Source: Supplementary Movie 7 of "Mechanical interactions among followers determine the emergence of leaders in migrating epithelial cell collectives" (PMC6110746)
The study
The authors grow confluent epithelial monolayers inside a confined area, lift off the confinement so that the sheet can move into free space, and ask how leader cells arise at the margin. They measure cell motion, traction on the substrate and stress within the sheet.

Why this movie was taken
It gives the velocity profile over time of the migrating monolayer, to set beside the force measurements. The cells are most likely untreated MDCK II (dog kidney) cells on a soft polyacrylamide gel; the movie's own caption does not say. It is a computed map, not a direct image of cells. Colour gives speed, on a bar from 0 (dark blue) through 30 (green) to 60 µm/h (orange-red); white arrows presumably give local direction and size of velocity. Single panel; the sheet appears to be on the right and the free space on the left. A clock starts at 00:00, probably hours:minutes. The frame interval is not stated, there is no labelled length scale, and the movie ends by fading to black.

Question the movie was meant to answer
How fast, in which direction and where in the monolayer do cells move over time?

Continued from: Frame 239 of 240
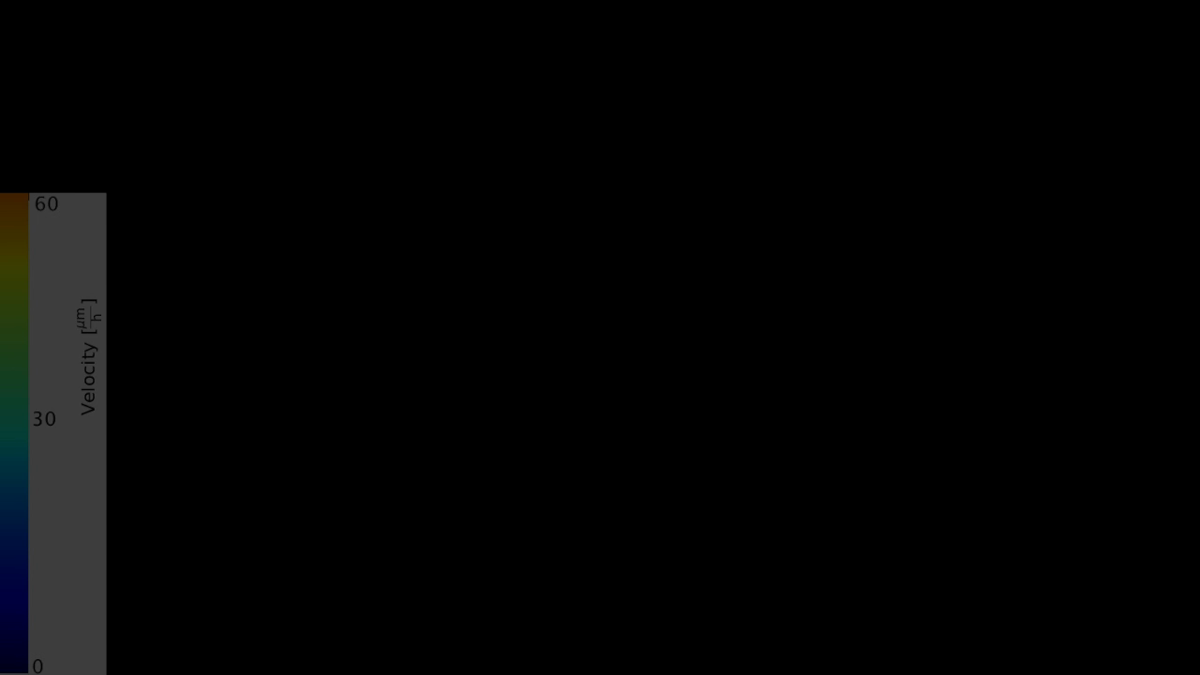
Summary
An epithelial sheet moves as a coupled system: each cell pulls on the substrate through its adhesions and on its neighbours through junctions, so motion in one place can recruit or restrain cells elsewhere. At 00:00 the margin was nearly straight, yet cells many rows deep already drifted together toward free space. Margin cells slid one way and then the other before a brief burst (00:30–01:20); the stretch beside it gained ground, then stalled. By 03:20 a thin strip of margin cells had aligned and pushed out a shoulder. This became a multicellular finger by 05:00, as followers sped up after the tip and both flanks streamed in. The finger then advanced in pulses: the tip outran a stalled base (06:50–07:40), many inner rows turned outward by 08:20, and followers led the next surge (09:00–09:20). Recording ended at 09:30 with the sheet still moving. The map shows only motion, but the study's stress map of the same field (Supplementary Movie 6) points to tension, passed through junctions, as the link.

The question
The movie answers this clearly for apparent speed, direction and place in one field, and only partly for the sheet in general. Early motion was mostly about 10 µm/h, oblique to the margin (frame 1). By frame 61 the main flow was a narrow marginal strip, turning outward at the shoulder. From frames 91 to 151 motion concentrated in the finger, its base and flanks, with bursts of 20–40 µm/h while much of the deep interior stayed slow; at frame 151 outward flow reached many rows back. Frame 172 shows the deep group at about 40. Edge speeds are less certain, cells are not resolved, and this map alone cannot show which cells pull or push.

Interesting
First, the finger's tip and followers took turns speeding up first, around 03:30 (tip) and 09:00 (followers). Leadership may be shared. Stress stayed near 20 Pa in the followers when they outran the tip at 04:10, and tip stress fell from about 21 to 11 Pa as they closed on it after 08:20, so pulling and slackening fit better than pushing. I am fairly sure of the order, less of the cause. Laser ablation behind the tip would test it.

Second, between 08:20 and 09:30 fast motion beside the finger passed from margin to deeper cells, as velocity waves do in other MDCK sheets [PMC5990758]. Stretch-activated ERK relayed through junctions [PMC9573968] is possible, but stress there was close to zero and the deep cells already exerted strong traction by 08:30, so independent deep activity is just as likely. I am fairly sure of the wave; the mechanism is a guess. An ERK biosensor, with MEK inhibition or α-catenin loss, would test it.

Third, the shoulder grew where followers were nearly still but increasingly loaded: stress behind it rose from about 10 to over 20 Pa between 02:00 and 03:20, before the first fast tip surge. Followers may select a leader by pulling rather than by flowing. The timing is clear in this one margin, the cause is not. Measuring many margins, or locally relaxing followers with optogenetic control of RhoA, would show whether loading is needed.

